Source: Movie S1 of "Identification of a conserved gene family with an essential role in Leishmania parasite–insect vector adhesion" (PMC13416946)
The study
The authors use proximity labelling, tagging and gene deletion in Leishmania mexicana to look for proteins associated with the flagellum of haptomonads, the form that attaches to the sand fly stomodeal valve. Haptomonads can be generated in vitro by letting free-swimming promastigotes (elongated body, long motile flagellum) settle on glass.

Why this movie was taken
It follows one candidate protein, KIAP4 (LmxM.32.2940), in live cells during in vitro differentiation. The cells express KIAP4 tagged with the fluorescent protein mNeonGreen (KIAP4::mNG, green), overlaid on a greyscale transmitted-light image. Promastigotes were grown in a glass-bottom dish for 12 h, and cells about to adhere were then recorded at 28 °C on a confocal microscope (63× objective). Single panel. The printed clock (h:min:s) runs from 00:00:00 to 08:24:00; playback is 1008× real time. Distinct images are about 70 s apart (inferred from the file). Scale bar 10 µm.

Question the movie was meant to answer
Where is the KIAP4::mNG signal in the cell, and does its position or brightness change over time as the cell interacts with the glass?

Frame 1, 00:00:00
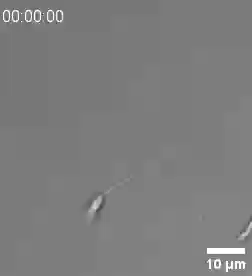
The Leishmania cell at the centre of this scene is still in a promastigote-like form, with a slender body and a thin flagellum leading from its anterior end. In a swimming promastigote, the axoneme and the paraflagellar rod beside it make the flagellum a motor that pulls the cell flagellum-first. In the sand fly, the same organelle can become an anchor. Earlier work on haptomonads describes a flagellum that shortens and widens, building an attachment plaque in which filaments and adhesion proteins link the flagellar skeleton, through its membrane, to the valve lining. Hydrophobic glass can substitute for that lining [PMC10195081].

The experiment asks whether KIAP4 belongs to this machinery, and when and where it gathers as a cell adheres. No KIAP4::mNG signal stands out in the body or along the flagellum. That absence means little, because this opening image is so heavily compressed that a faint spot would be lost.

The same limit applies to shape. About 8 µm of body and the first 9 µm of flagellum can be made out, but the flagellum fades rather than ends, so its full length is unknown. The stretch that can be seen is thin, with no swelling of the haptomonad kind. The blurred posterior end may be tilted out of focus or moving. A single image cannot show whether the flagellum already touches the glass. A second cell lies partly out of view.

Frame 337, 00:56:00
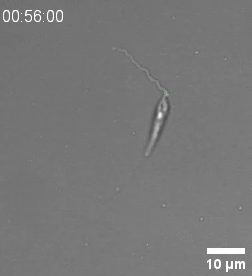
The cell has made one contact, lost it, and is now drawing itself flagellum-first up to a second, with faint KIAP4::mNG marking each probable contact. At 0:02 KIAP4 already sits at a distal bend of a promastigote-like flagellum 20-23 µm long, about 18 µm from the body. That bend stays put until 0:18. The body then lurches about 9 µm toward it within a minute as the flagellum loops. By 0:20-0:21 the flagellum is free and extended ahead, and the KIAP4 spot is gone. Early adhesion of *L. mexicana* to glass is reversible in other work [PMC10195081], and this looks like such a failed attempt.

The body, about 16-17 µm long, moves past the old site. From about 0:37 the flagellum bends at a new, nearly stationary spot. The body approaches until the stretch behind the bend shrinks from about 11 to 2 µm by 0:50, while the stretch ahead lengthens to about 18 µm. The flagellum is therefore sliding past its contact rather than shortening, as reported for cells tagged for other KIAPs [PMC11322530].

Intraflagellar transport motors gripping surface-bound membrane proteins drive gliding in *Chlamydomonas*, but at roughly 0.3-1 µm/s [PMC3679542]. This approach averages only about 0.01 µm/s, so strong drag at the contact, beating against a weak tether, or another traction force is needed to explain it.

KIAP4 appears at the new bend by 0:43-0:45 and stays faint to 0:56. No spot is visible anywhere between 0:20 and 0:42, so it is either reassembled from a dispersed pool or carried below detection.

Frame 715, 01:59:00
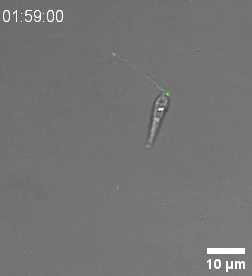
The cell has stopped gliding and is now held at one site, where KIAP4 has built up. The signal at the flagellum's near-basal bend rises about three- to fourfold around 0:59-1:05 and then stays put, while neighbouring cells appear and disappear. The jump coincides with a refocus onto the glass, so its suddenness is not reliable. The signal keeps its level after focus drifts off again from about 1:14, which suggests that some accumulation is real. This fits stable anchorage with KIAP4 concentrating at the contact, though it does not show that KIAP4 does the holding. The body draws the last 1-2 µm up to the spot, shortens from about 16 to 14-15 µm and broadens anteriorly, perhaps an early step of haptomonad remodelling.

Beyond the anchor, the flagellum still spans about 17 µm, so disassembly has not visibly begun. It looks thinner, fainter and straighter from about 1:15, but only as the focal plane leaves the glass, so this is not evidence that the axoneme or paraflagellar rod is being lost.

Traces of KIAP4 signal appear near the tip around 1:38, and a distinct tip spot is present from about 1:53 to 1:59. The tip may have made a second contact, or KIAP4 may be accumulating there by transport.

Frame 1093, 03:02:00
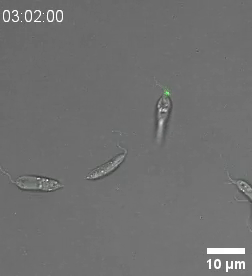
The anchored cell now appears to be dismantling the flagellum beyond its attachment while keeping KIAP4 at the anchor. The traceable free stretch falls from about 17 µm to 14 µm by 2:10-2:15, 11-13 µm by 2:30, and about 10 µm near 3:02, where only its basal few micrometres are easy to see. No length gathers behind the anchor, so this is not the earlier sliding. Probably the axoneme is losing tubulin from its distal end faster than intraflagellar transport replaces it, turning a motor into a holdfast. In other *L. mexicana* cells adhering to glass, axoneme and paraflagellar rod markers shorten together with the flagellum [PMC10195081]. Here the thread lies out of focus throughout the interval, so the rate is uncertain.

The distal KIAP4 spot fades by 2:07, so any second contact at the tip was short-lived. The anchor signal looks speckled and flickers but persists; material from the tip could have moved there, but none is seen doing so. Nearby unanchored cells show no comparable spot, linking enrichment to stable attachment.

The body pivots about the anchor, and its posterior blurs from about 2:40 without a matching change of focus on the glass, suggesting it tilts off the surface while its broadened anterior stays held.

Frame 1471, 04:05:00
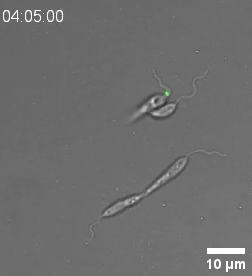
The anchored cell has settled into a stable hold, with KIAP4 confined to the anchor region and flagellar disassembly slowed or paused. The free flagellum reads about 9 µm from 3:31, when it comes back into sharp focus, and 8-9 µm at 4:05. It was about 17-18 µm when last sharp, near 1:13, so the net loss over the past two hours is real even though its course in between is blurred.

KIAP4 looks speckled and spread along the proximal flagellum up to 3:30, then forms one bright, compact spot at 3:31. The whole field refocuses in that same minute, so the abrupt change is best read as focus. The protein may have been compact at the contact all along, and this does not show a plaque condensing.

The body swings through roughly 50° about this fixed point, its posterior still blurred; the widest swing, at 4:05, comes as another cell lies against it. The attachment therefore resists displacement yet allows rotation, as a small contact would. It also holds when another cell passes close by at 3:12-3:14.

No neighbour shows a KIAP4 spot, including a pair joined by their posterior ends, probably daughters in late cytokinesis. Enrichment thus still tracks stable attachment.

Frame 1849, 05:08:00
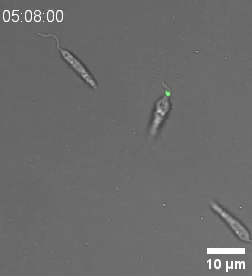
The anchored cell has resumed dismantling the flagellum beyond its attachment. The free stretch shortens from about 8 µm to 5-5.5 µm by 4:36, changes little until 4:58, and reads only 3-4 µm at 5:08, when its end is blurred and may be bent or tilted. The tip is traceable through most of this and no loop gathers behind the anchor, so shortening is now better supported than sliding or defocus. Distal axoneme disassembly outpacing delivery by intraflagellar transport remains the likely mechanism.

KIAP4 stays at the anchor. It looks about a third dimmer and speckled from 4:15 to 4:33, then compact and bright again, but focus on the glass weakens and recovers over the same minutes, so no loss and regain of protein need be inferred. The contact is thus retained while the motile part is removed, although weak KIAP4 may also mark the remaining stub. The body swings back through about 45° by 4:14 and out again by roughly 30° at 4:19, then only wobbles, with its broad anterior held close and its posterior still blurred.

The joined pair is gone by 4:26, leaving one cell in its place, so abscission may have occurred unseen. Passing cells, including one touching the anchored cell at 4:47, lack a KIAP4 spot.

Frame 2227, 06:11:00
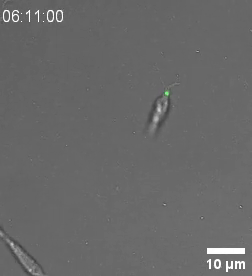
The anchored cell has settled again into a stable hold, with its contact kept and flagellar shortening stalled. The stretch beyond the anchor stays at about 4-5 µm from 5:13 onward, so most of the last loss was over by about 4:36. Disassembly thus seems to come in bouts; during this pause, axonemal loss and intraflagellar delivery may be nearly balanced.

The remaining stub swings to the other side of the anchor by 5:13 and bends further by 6:11, so it is not firmly stuck along its length. Whether it still beats or is moved passively cannot be told at this sampling.

KIAP4 stays one compact, bright spot at the anchor, with no clear further gain while focus holds steady, consistent with a protein retained in an established plaque. Bleached KIAP1, another plaque protein, likewise shows no recovery in haptomonads made in vitro [PMC11322530]. The body only wobbles, even with another cell alongside at 5:18. Passing long-flagellated cells still lack a spot.

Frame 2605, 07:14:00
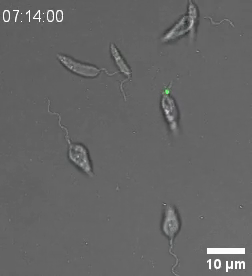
The anchored cell is trimming its free flagellum a little further while its attachment stays fixed. The stub measures about 4.5-5 µm until 6:42, then about 3-3.5 µm from 6:57 onward. This small loss fits another bout of distal axoneme disassembly, though a tilted tip could mimic part of it.

KIAP4 remains a compact, bright spot that moves less than about 0.5 µm. Its signal is roughly 15% higher than an hour earlier with focus unchanged, so the plaque may still be gaining protein slowly. The body swings about 30° around the spot by 6:42 as another cell lies alongside, while the stub keeps nearly its earlier direction and turns only slightly later. Body and stub therefore need not move as one rigid piece. The body turns little after that, even when a neighbour touches its posterior at 7:04.

Two pairs of unanchored cells are joined posterior to posterior, the arrangement expected when the furrow has run from anterior to posterior [PMC10927142]. Both have separated, by about 6:36 and 7:06. In the first, one member is already furrowed lengthwise while still joined and its halves come apart by 6:50, so final separation can lag into the next division. These long-flagellated cells show no KIAP4 spot, even where flagella touch other cells, which again links enrichment to stable attachment.

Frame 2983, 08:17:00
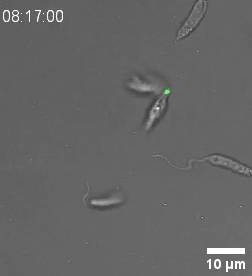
The anchored cell has its hold tested and keeps it, pivoting widely on a contact that still carries KIAP4. The spot stays compact and moves less than about 0.5 µm, while the body swings roughly 75-80° between 7:46 and 7:56, mostly from 7:53 to 7:55, then partly back by 8:17. A neighbour's posterior touches the anchored cell's posterior at 7:53-7:54 and moves away as the body swings, and a furrowed dividing cell lies against it at 7:55-7:58 and again at 8:04, so they probably dragged or pushed it. A small, strong plaque near the flagellum's base would resist displacement yet allow this turning.

The free flagellum is down to about 2 µm or less and can barely be traced at 8:17, so the cell is nearing the short-flagellum haptomonad form, unless the stub is tilted. The body now reads about 11 µm, against 14-15 µm at 1:59, through remodelling or tilt.

Two broad unanchored cells split lengthwise from about 7:22, as expected when the *Leishmania* cleavage furrow advances from the anterior end. The dividing cell beside the anchored one opens progressively, and by 8:06-8:13 its halves are joined only at their posteriors. Neither broad cell shows a KIAP4 spot, so enrichment follows attachment rather than division.

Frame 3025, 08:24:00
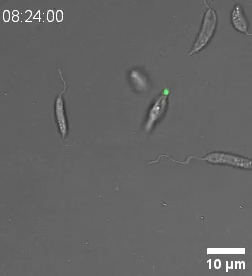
The anchored cell ends the movie holding steady, with KIAP4 still concentrated where its shortened flagellum meets the glass. The compact spot neither moves nor clearly brightens, and the body, now tapering toward it, barely turns once the neighbouring pair leaves. That supports the idea that the earlier wide swing was driven by contact. No free flagellum can be traced with confidence beyond the spot, so the cell is close to the haptomonad form, although a short stub could be hidden by the signal or by focus.

A nearby promastigote's long flagellum keeps changing its bends and blurs in mid-stroke at 8:19, so it is still a working motor and has no KIAP4 spot. The posterior-joined pair also lacks one; only one member is evident by 8:20, so they probably separated.

Across the movie, KIAP4 marks a first contact that fails and vanishes with it, gathers at the second as gliding stops, and persists there, edging upward late on, while the flagellum shortens. This fits a component of the attachment plaque, but whether it is required for adhesion needs the deletion mutant.

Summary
A *Leishmania* promastigote uses its flagellum as a motor, and to colonise the fly's valve it must turn that motor into a holdfast. One cell makes much of this switch here. From 0:02, faint KIAP4 marks a fixed distal bend where the flagellum probably touches the glass. At 0:19-0:20 the flagellum comes free and the spot vanishes. A second contact forms, and from about 0:37 the body draws up to it as the flagellum slides past. KIAP4 is visible there by 0:43-0:45, and gliding stops by about 1:06.

The flagellum beyond the anchor then shortens from about 17 µm at 1:59 to 8-9 µm near 4:05, 4-5 µm by 5:13-6:11, and about 2 µm or less by 8:17, probably through distal axoneme disassembly. The body also looks shorter. The anchor holds while the body pivots, even when neighbours touch it. Dividing and free-swimming neighbours keep long flagella. By 8:24 the cell is close to the haptomonad form.

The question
KIAP4::mNG concentrates at the flagellum's apparent contact with the glass, finally just ahead of the cell body. It marks a distal bend at 0:02-0:18, is undetected from 0:20 to 0:42, and returns at a fixed near-basal site from 0:43. It is three- to fourfold stronger there by about 1:05, with a transient second spot at the tip at 1:53-2:06. The anchor spot then keeps its place to 8:24. Unattached neighbours show no spot.

The movie answers location clearly and brightness partly. Focus on the glass changes in the same minutes as the jump at 0:59-1:00, the sudden compaction at 3:31 and the dimming at 4:15-4:33, so those steps cannot be read as protein movement. From about 5:15 focus is stable, and the anchor signal still rises by roughly a fifth by the end. The movie follows one cell, without a side view proving glass contact, and cannot show that KIAP4 is needed for adhesion.

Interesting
1. The flagellum slides past a nearly fixed contact before anchoring (0:37-0:56). The sliding is fairly certain, the motor unknown. At about 0.01 µm/s it is far slower than gliding by intraflagellar transport in *Chlamydomonas*, roughly 0.3-1 µm/s [PMC3679542], so transport against strong drag, beating against a tether, or another traction force are all open. Fast imaging of tagged transport proteins, with acute inhibition of transport, would help separate these.

2. KIAP4 foci can be temporary. One disappears as the first contact fails, matching the reversible early adhesion seen in other cells [PMC10195081], and one marks the flagellar tip for about 13 minutes. KIAP4 may gather at trial contacts and disperse when they fail, or transported protein may pause at the tip. Total internal reflection imaging would test for contact, and photoconvertible KIAP4 would show whether material from lost sites reaches the anchor.

3. The flagellum shortens only after stable anchorage, apparently in bouts. Attachment might signal disassembly. Net shortening is well supported by sharply focused images at about 1:13, 3:31 and later, whereas the pauses are less secure because tilt affects length. Tagged axoneme and paraflagellar rod proteins imaged in three dimensions, in adhesion-deficient mutants as well, would test both ideas.

